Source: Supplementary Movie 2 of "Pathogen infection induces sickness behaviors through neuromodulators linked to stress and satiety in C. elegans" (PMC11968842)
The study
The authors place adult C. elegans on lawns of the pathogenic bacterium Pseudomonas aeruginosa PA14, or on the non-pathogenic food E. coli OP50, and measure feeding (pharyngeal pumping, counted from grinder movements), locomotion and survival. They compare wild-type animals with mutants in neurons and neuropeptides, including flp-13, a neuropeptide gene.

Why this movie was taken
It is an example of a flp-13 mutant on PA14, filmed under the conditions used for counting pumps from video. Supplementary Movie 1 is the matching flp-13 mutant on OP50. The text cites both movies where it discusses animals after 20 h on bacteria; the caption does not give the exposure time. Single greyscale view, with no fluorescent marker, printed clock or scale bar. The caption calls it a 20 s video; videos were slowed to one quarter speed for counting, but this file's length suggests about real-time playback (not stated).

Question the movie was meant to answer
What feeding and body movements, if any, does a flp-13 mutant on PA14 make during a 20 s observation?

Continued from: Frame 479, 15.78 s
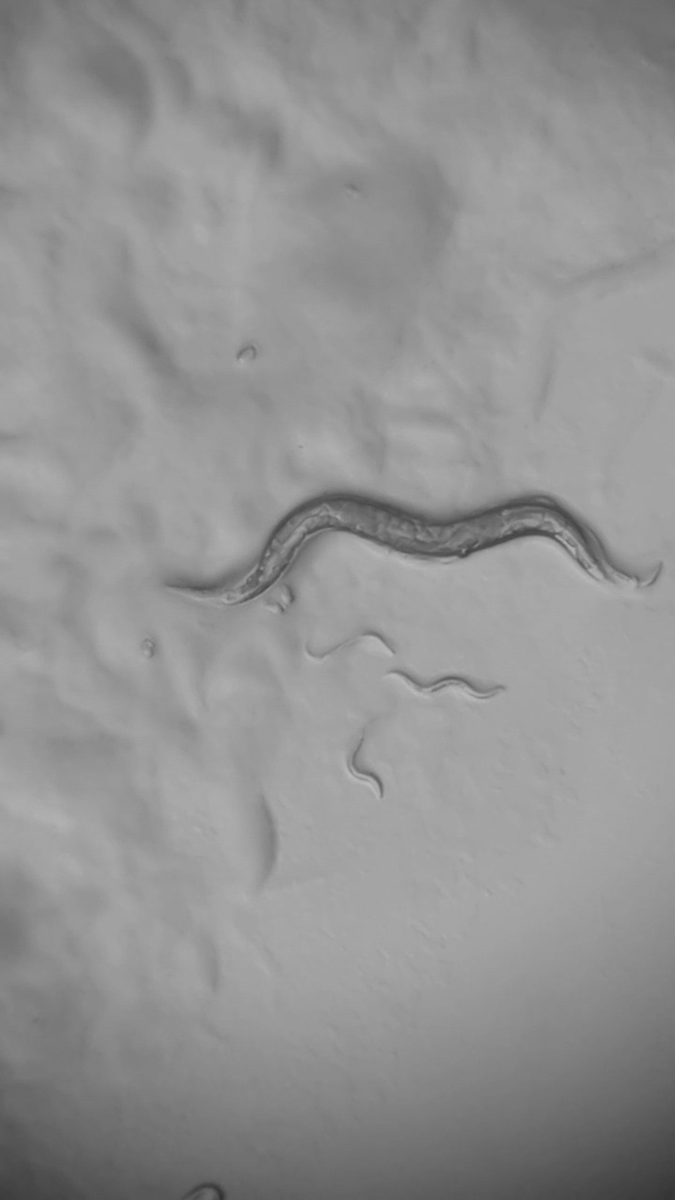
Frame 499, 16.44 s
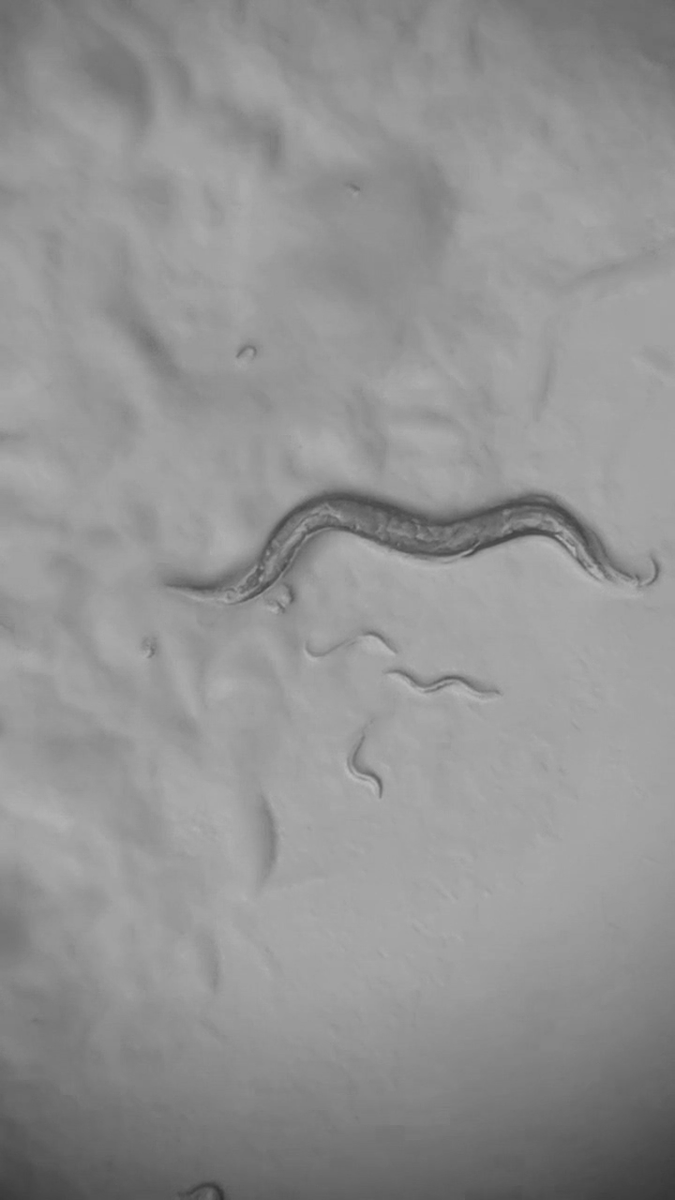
The adult still sends no bend along its body, and its trunk and whip-like end hold through 16.4 s. Another 0.66 s adds little to the case for sustained inactivity, and pumping remains unresolved.

The third larva continues its reversal, sliding back along its fixed bends by about another 5% of its length. Its unrolling passes straight, so the once-raised tip now droops slightly as it is drawn back. The animal can therefore coordinate its whole body, even though it covers little ground.

At the adult's end opposite the whip, the larva-like structure reverses its earlier loosening, curling its tip upward into a rounder hook mostly by about 16.1 s. This is probably a small swing made by shifting contraction between opposing body-wall muscles. The other two larvae largely hold their postures.

Near the presumed vulva, the compact point draws out into a fine streak along the adult's edge from about 16.0 s, reaching further along the body than the point did. Tissue anchored at the vulva should not travel this way, which favours a tiny larva bending there.

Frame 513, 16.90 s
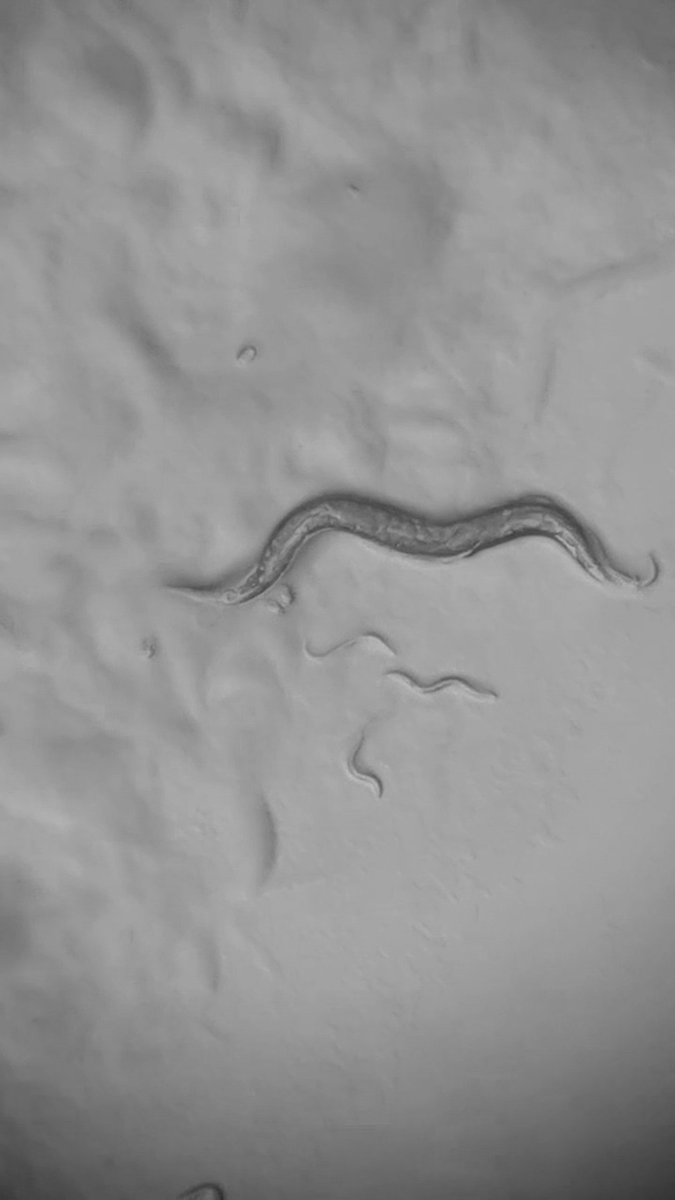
The adult remains inactive, holding its trunk bends and whip-like end for another half-second, 16.9 s in all. A well-fed pharynx would fit in about two pumps here, but the grinder is still unresolved, so neither feeding nor its absence can be read from this stretch.

The third larva's reversal is slowing. It slides back only about another 1% of its length along its fixed bends, and its once-raised tip droops slightly further by about 16.8 s. The backward drive of its body-wall muscles is probably fading, leaving the front straightened along the track it has just retraced. The other two larvae essentially hold their postures, as does the hooked structure at the adult's end opposite the whip, apart from a marginal opening of its hook. Near the presumed vulva, the fine streak persists without a clear new bend, so this interval does not help decide between a tiny larva and vulval tissue.

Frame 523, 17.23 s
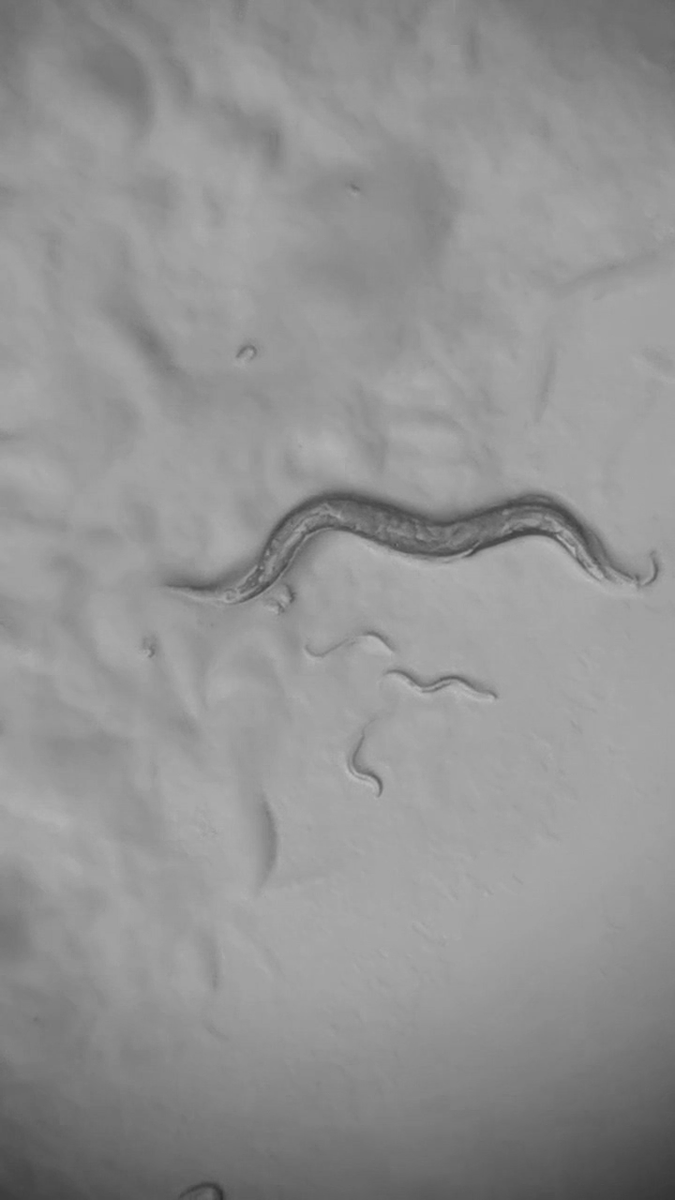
The adult stays inactive: its trunk bends and whip-like end hold for another third of a second, 17.2 s in all, and no crawling wave starts. This is too short to change the balance between dwelling, quiescence and impairment. A well-fed pharynx would complete only one or two pumps here, and no grinder stroke can be resolved.

The nearby larvae also hold their postures, so the third larva's reversal has ended or paused. The larva-like hook at the opposite end opens marginally at most. The streak near the presumed vulva shows no movement beyond image noise.

A small ring-like feature sits where the whip-like end joins the trunk, about an eighth of a body length from the tip. In the companion flp-13 animal on OP50, the grinder lies about that far from the nose, so the ring could be the pharyngeal bulb. At the opposite end the gut closes in a wedge, much as it does at that animal's tail. Yet the whip-like end is far narrower than a healthy head, and the ring could equally be hindgut tissue. Head and tail therefore stay unassigned.

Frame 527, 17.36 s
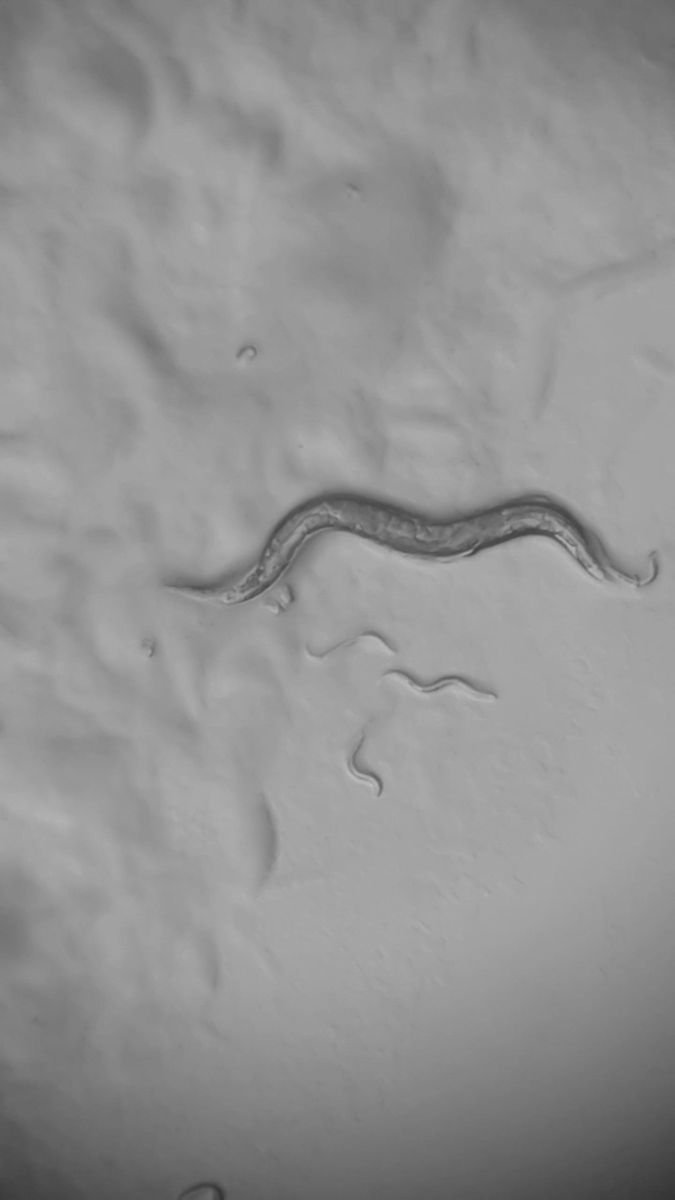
The adult did not visibly change over this 0.13 s: its trunk bends and whip-like end hold, and no crawling wave starts, leaving it inactive for 17.4 s in all. The larvae, the hooked structure at the end opposite the whip and the streak near the presumed vulva also keep their postures, with any differences too small to count as movement.

The interval is shorter than one full pump cycle at a well-fed rate, roughly a fifth to a quarter of a second if playback is real time. Even a clearly resolved grinder might therefore show only part of a stroke, so this stretch says nothing about feeding. Nor does it help separate dwelling, quiescence and infection-related impairment. The larvae's shared stillness is equally uninformative, since their earlier tip bends mostly took several tenths of a second or more.

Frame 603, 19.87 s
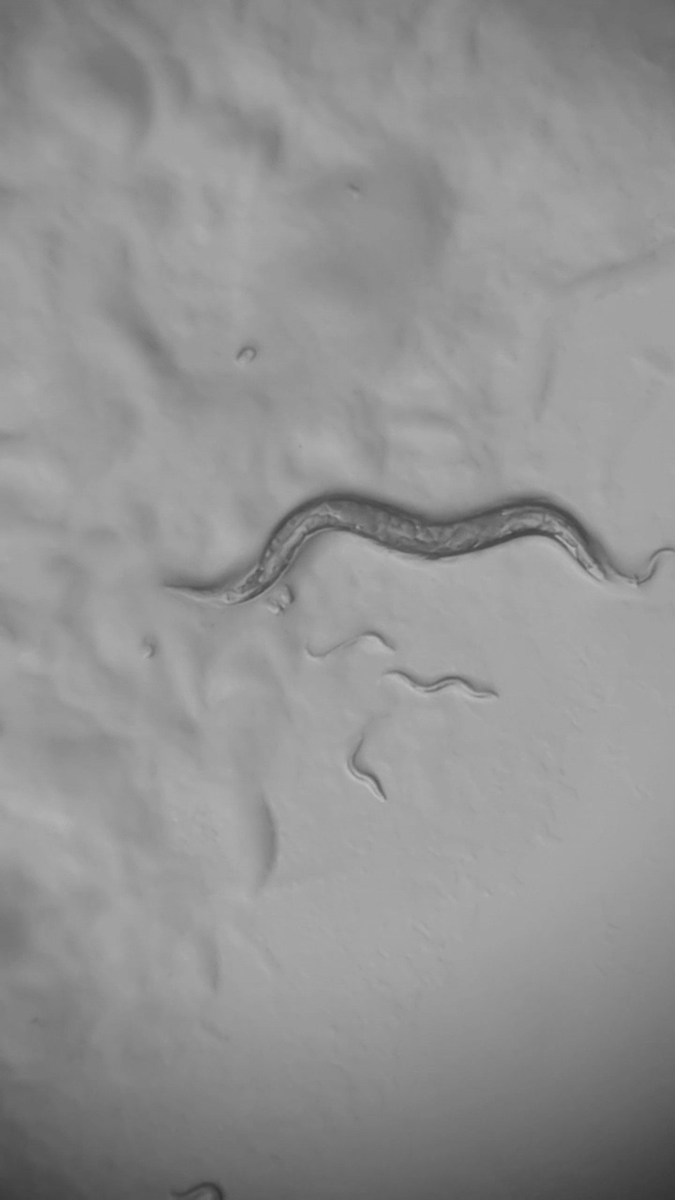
The adult ends the observation as inactive as it began: its trunk bends and whip-like end hold through 19.9 s, when a brisk crawler would have covered nearly four body lengths. If it is alive, it can stay still on PA14 without FLP-13, but one animal cannot show what causes this or whether it is dwelling, quiescent or impaired. Its pumping remains unresolved, so the feeding half of the question stays open.

At the end opposite the whip, the fine structure opens its hook by about 18.2 s, then swings its tip outward into an opposite bend and reaches out of view, with at least twice the free length it had at the start. Two opposed bends on a body sliding past a motionless trunk make a separate larva nearly certain. The lowest larva uncurls its end, mostly between 18.3 and 19.0 s. The third creeps forward by only about 2% of its length after its reversal, and the nearest largely holds its posture.

The dark streak near the presumed vulva fades by about 18.2 s. By the end only a faint dark stretch remains, further back along the same edge, which fits a larva shifting better than fixed vulval tissue.

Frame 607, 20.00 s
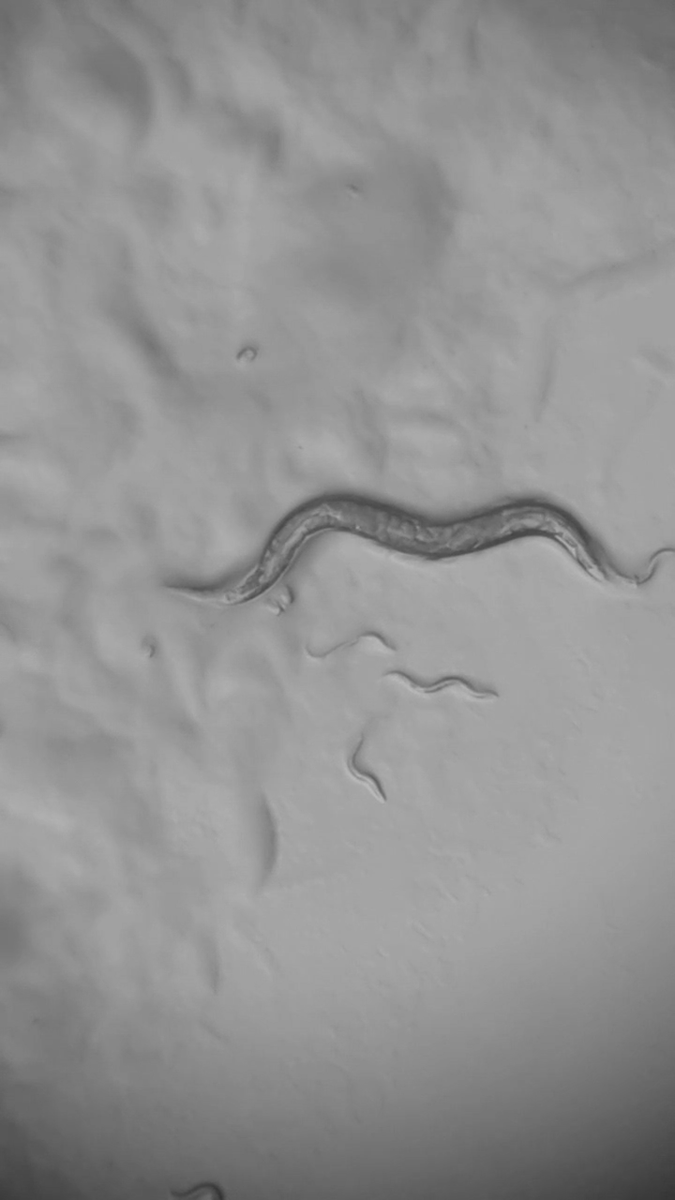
The adult did not visibly change over this last 0.13 s: its trunk and whip-like end hold, and the observation closes at 20.0 s without a single propagated body wave. The larvae and the outward-bent larva-like structure at its end opposite the whip also keep their postures, which is unsurprising because their earlier bends mostly took several tenths of a second or more.

The interval is shorter than one well-fed pump cycle, and the grinder is still unresolved, so it adds nothing about feeding. For the movie's question, this flp-13 mutant shows no crawling on PA14 in 20 s, while its pumping cannot be judged here. Stillness without FLP-13 is compatible with other quiescence signals or with infection-related impairment. Telling these apart would need a resolved grinder, a touch test and matched wild-type and OP50 animals.

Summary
An adult worm crawls when motor neurons alternate dorsal and ventral body-wall muscle contraction, and feeds when its pharynx pumps bacteria past the grinder. In other work, FLP-13 peptides from the ALA neuron help suppress both behaviours after cellular stress (PMC5241116). Here, a flp-13 adult on PA14 held the same trunk bends and whip-like end from 0 to 20.0 s, without a travelling body wave, and its internal tissue did not slide along its axis. Its smooth, full outline persisted, but does not establish that it was alive. Small worms nearby, probably L1 larvae, repeatedly bent their tips and made small crawling movements. One crept forward by about 9% of its length by 14.4 s, then reversed by about 13% between 15 and 17 s. At the adult's end opposite the whip, a fine structure hooked by 4.3 s, straightened from about 10.5 s, hooked again by 14.3 s and bent outward by 19.9 s. Its free part shortened and lengthened, at least doubling by the end, so it is almost certainly a separate larva sliding along the adult. The adult's grinder was never resolved.

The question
The movie answers the question partly. For locomotion, the answer is clear: this adult made no crawling movement during 20 s, as its matching trunk at 0.00, 4.29, 14.32, 16.90 and 20.00 s shows. Moving larvae in the same frames show that the recording was live. In the companion movie, a flp-13 mutant on OP50 crawls and swings its head, with its grinder visible in some frames. Head movement is not seen here, but head and tail cannot be assigned securely. Feeding is not answered, since no frame resolves grinder strokes. Neither end shows a steady pump-like rhythm, but this cannot exclude small, slow or irregular pumps. The movie cannot distinguish dwelling, quiescence, impairment or death, and one animal on each food cannot show an effect of flp-13 or of infection.

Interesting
First, the larvae move but cover little ground. At least one slides back and forth along bends that stay fixed to the surface, which is genuine crawling at low speed. This could be local foraging or weakness on the pathogen. I am confident of the movement, but not its cause. Longer tracking on PA14 and OP50, with gentle touch, would test this.

Second, mobile larva-like structures lie along the adult, at the end opposite the whip and near its presumed vulva. They may be larvae held beside it, perhaps in its film of liquid, or progeny that hatched inside and are emerging. A larva sliding along the outside is likely at the end; internal hatching is only a guess. High-magnification imaging of the uterus and body wall, or sterile adults, would separate these.

Third, small curled bodies above the adult, near its whip-like end and at the lower edge change shape; the last opens from about 12 s and extends by 20.00 s. They may be partly hidden larvae or, for the first two, late embryos or hatchlings. Movement is fairly certain, identity is not. Focusing through the lawn and following them longer would tell.

